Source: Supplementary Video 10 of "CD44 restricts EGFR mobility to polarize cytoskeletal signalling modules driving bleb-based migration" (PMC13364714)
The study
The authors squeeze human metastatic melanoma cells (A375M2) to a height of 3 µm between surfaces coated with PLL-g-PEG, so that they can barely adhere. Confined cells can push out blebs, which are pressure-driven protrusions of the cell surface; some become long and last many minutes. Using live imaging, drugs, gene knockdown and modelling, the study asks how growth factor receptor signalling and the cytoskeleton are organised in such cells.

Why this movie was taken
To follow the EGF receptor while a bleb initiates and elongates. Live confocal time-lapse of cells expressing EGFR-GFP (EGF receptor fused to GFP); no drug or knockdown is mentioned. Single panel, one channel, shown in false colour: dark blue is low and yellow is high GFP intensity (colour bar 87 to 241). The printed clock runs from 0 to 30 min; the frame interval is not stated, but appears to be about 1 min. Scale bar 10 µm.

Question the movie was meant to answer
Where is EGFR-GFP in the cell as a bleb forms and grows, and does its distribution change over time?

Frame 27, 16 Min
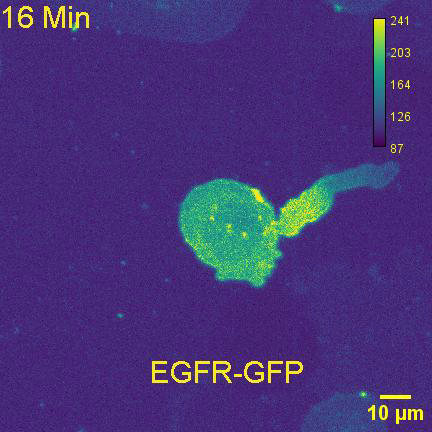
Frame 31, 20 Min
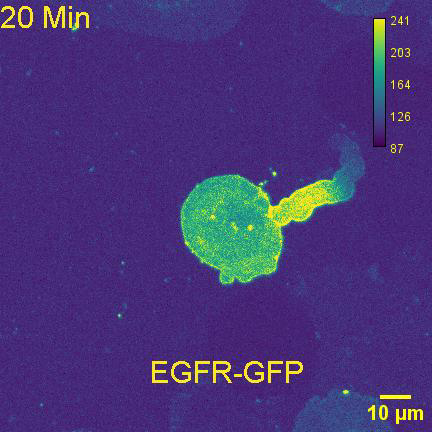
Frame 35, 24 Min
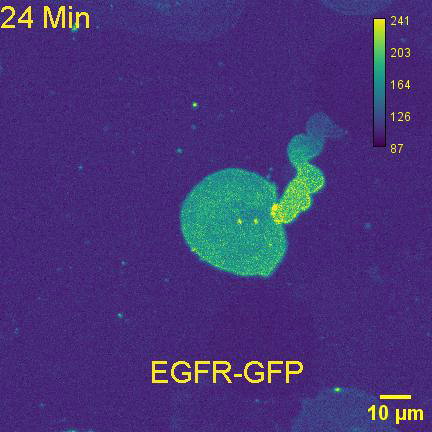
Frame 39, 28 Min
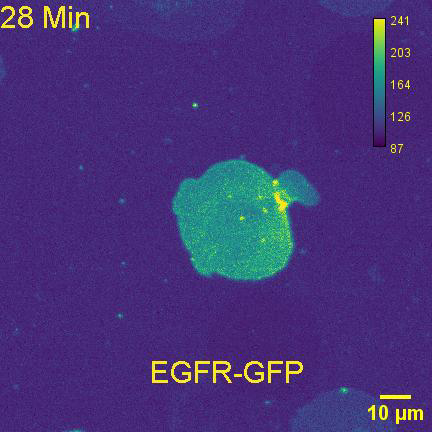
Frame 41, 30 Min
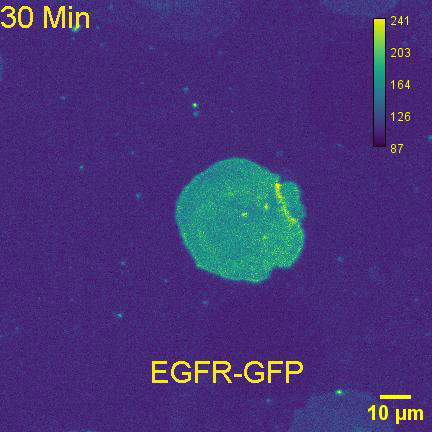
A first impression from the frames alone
EGFR-GFP falls in discrete steps at constrictions of a beaded bleb. Seen: from about 21 min the bleb becomes a chain of rounded lobes. At 24-26 min each lobe looks fairly uniform, but its level differs from the next: bright shaft, intermediate lobe, dim tip lobe, with changes near the waists. The body-bleb neck is also a sharp change. Inference: narrow waists, or contractile rings there, may slow receptor exchange enough for each lobe to keep its own composition, so a smooth slope becomes a staircase. A waist alone would preserve rather than create differences, so this could work together with retention at the base. The beading could be cortical contraction or a tension-driven shape instability.

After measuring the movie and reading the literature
Receptor gradient steepens at one bleb pinch
In one retracting, beaded melanoma bleb, the EGF receptor level drops in a local step at only one of three visible pinches; the rest is a graded fall whose main slope was present before strong beading, and the lobes do not keep their own receptor level.

The claim was that EGFR-GFP falls in discrete steps at the waists of a beaded bleb, because waists slow exchange and let each lobe keep its own level. The decisive tests (bleaching one lobe, a membrane marker, myosin, more beaded blebs) cannot be run here; this is one bleb in one cell.

The beading is real. From about 23 to 26 min the retracting bleb is broken into a bright shaft, a middle lobe and a dim tip lobe. One waist of three, between shaft and middle lobe, carries a local drop, in 3 of 4 frames: slope 4 to 8 units per pixel there against 2 or less beyond it, and a 16-26% fall in level. The other two waists carry none. The middle lobe is graded, not flat. Over the whole axis, slope does not follow narrowness (mean r about 0.1, p 0.2-0.3), and the share of drop near waists is above chance only in frames 34 and 35, while a synthetic staircase puts over 90% there.

Some measurements lean the other way. The single steepest point lies within 4 px of a width minimum in 5 of 7 frames, though two of those minima are shallow and depend on the axis used. In frame 37 slope does follow narrowness. So narrowing and the steep part may be linked at one place, but there is no general staircase.

The steep front, bright shaft to dim tip, is already present at 17-20 min, before strong beading, and the stepped waist formed beside it. In other cells EGFR and CD44 show sharp fronts without a matching waist. Nor do lobes keep their composition: over three minutes the middle lobe rises from 72 to 115 and the tip lobe from 26 to 45, through leak or because membrane passes a moving pinch. With the paper's diffusion coefficient, an 8 um lobe needs about 25 min to mix (inference), so plateaus would not arise that way.

The paper already reports the main pattern, a rear-high EGFR domain restricted by CD44 and ERM proteins, and plots this movie to 8 min. Trapping of soluble contents by a bleb neck is known in A375 cells (PMC4522647), and partial membrane barriers at spine necks (PMC4262254).

What stays open is why the edge sharpened at one pinch. A bright rim suggests a fold or edge-on membrane. A partial barrier, or a pinch forming at the domain edge, is not excluded.

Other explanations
1. Waists as diffusion barriers keeping each lobe's composition (first reader): about 15% for a real partial barrier at B; lower for all waists. For: localised drop at B in 3 frames; steepest point near a width minimum in 5 of 7 frames. Against: A and C show no step; middle-lobe mean rises 72, 87, 104, 115 at areas 701, 787, 747, 595 px, and tip-lobe mean rises 26, 27, 35, 45 as its area grows 542 to 842 px over 3 min. Lobes were cut by manual chords, so membrane passing a moving waist could also do this.
2. Fold, overlap or edge-on membrane at B, about 35% as a contributor (not exclusive). For: signal overshoot just proximal to B and a bright rim at the shaft end. Against: levels 5-15 px beyond B still differ.
3. Lobe height or volume alone, about 5%. The paper reports CAAX-GFP and GPI-GFP even along leader blebs, and CAAX is flatter than EGFR in Video 9. Not tested in this beaded bleb.
4. False-colour display: adds to the look of discreteness (inference), but the drop at B remains in decoded values.
5. Passive geometry (slope proportional to 1/width): not detected over the whole axis (mean r about 0.1), except in frame 37 (r 0.74, p=0.02); may add to B.

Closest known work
Nearest opened: PMC4522647 (opened, passages; Logue 2015): A375 leader-bleb contents are trapped by the narrow bleb neck, tested by mEos photoconversion. Same: a constriction limits exchange in the same kind of bleb. Differs: soluble protein at the body-bleb neck, not receptor between lobes.
PMC13364714 (source, opened): rear-high EGFR gradient, restriction by CD44/ERM; says nothing found on lobe waists.
PMC4262254 (opened, passages): septin-7 at dendritic spine necks slows membrane protein exchange without full block. Differs: neuron, submicron neck, septin.
PMC4739495 (abstract only): spine-neck geometry restricts membrane proteins.
PMC7018976 (abstract only): beading of membrane nanotubes from membrane heterogeneity.
PMC13213987 (abstract only): invaginations at bleb base sequester curvature-preferring proteins.
Five searches showed no report of receptor steps at waists of a beaded bleb. Left as new: at most one sharpened edge at one pinch in one bleb.

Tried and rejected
First loose mask and medial path had a halo and cut corners; replaced by a local half-maximum mask. Harmonic axis inflated arc length; smoothed axis used. The two axes place waists differently, so whole-axis tests are less trustworthy than the chord profiles. The a check shift test also favours the synthetic, which shares its axis. First CD44 front finder returned x=662 in every frame and was discarded; redone by a green-minus-blue crossing, approximate. Several step fits hit bounds (sigma 1 or 7 px, centre -8 or 8), including a small preferred step off-waist at 36 C; frame 37 B step height is poorly constrained (106 +/- 82). Shaft omitted in frame 37 and later because it lies on the body. Videos 6 and 12 have no strong beads. Video 8 was viewed, not measured. My earlier reading that the steepest point was away from waists in early frames was withdrawn (within 4 px of shallow minima in 32 and 33).

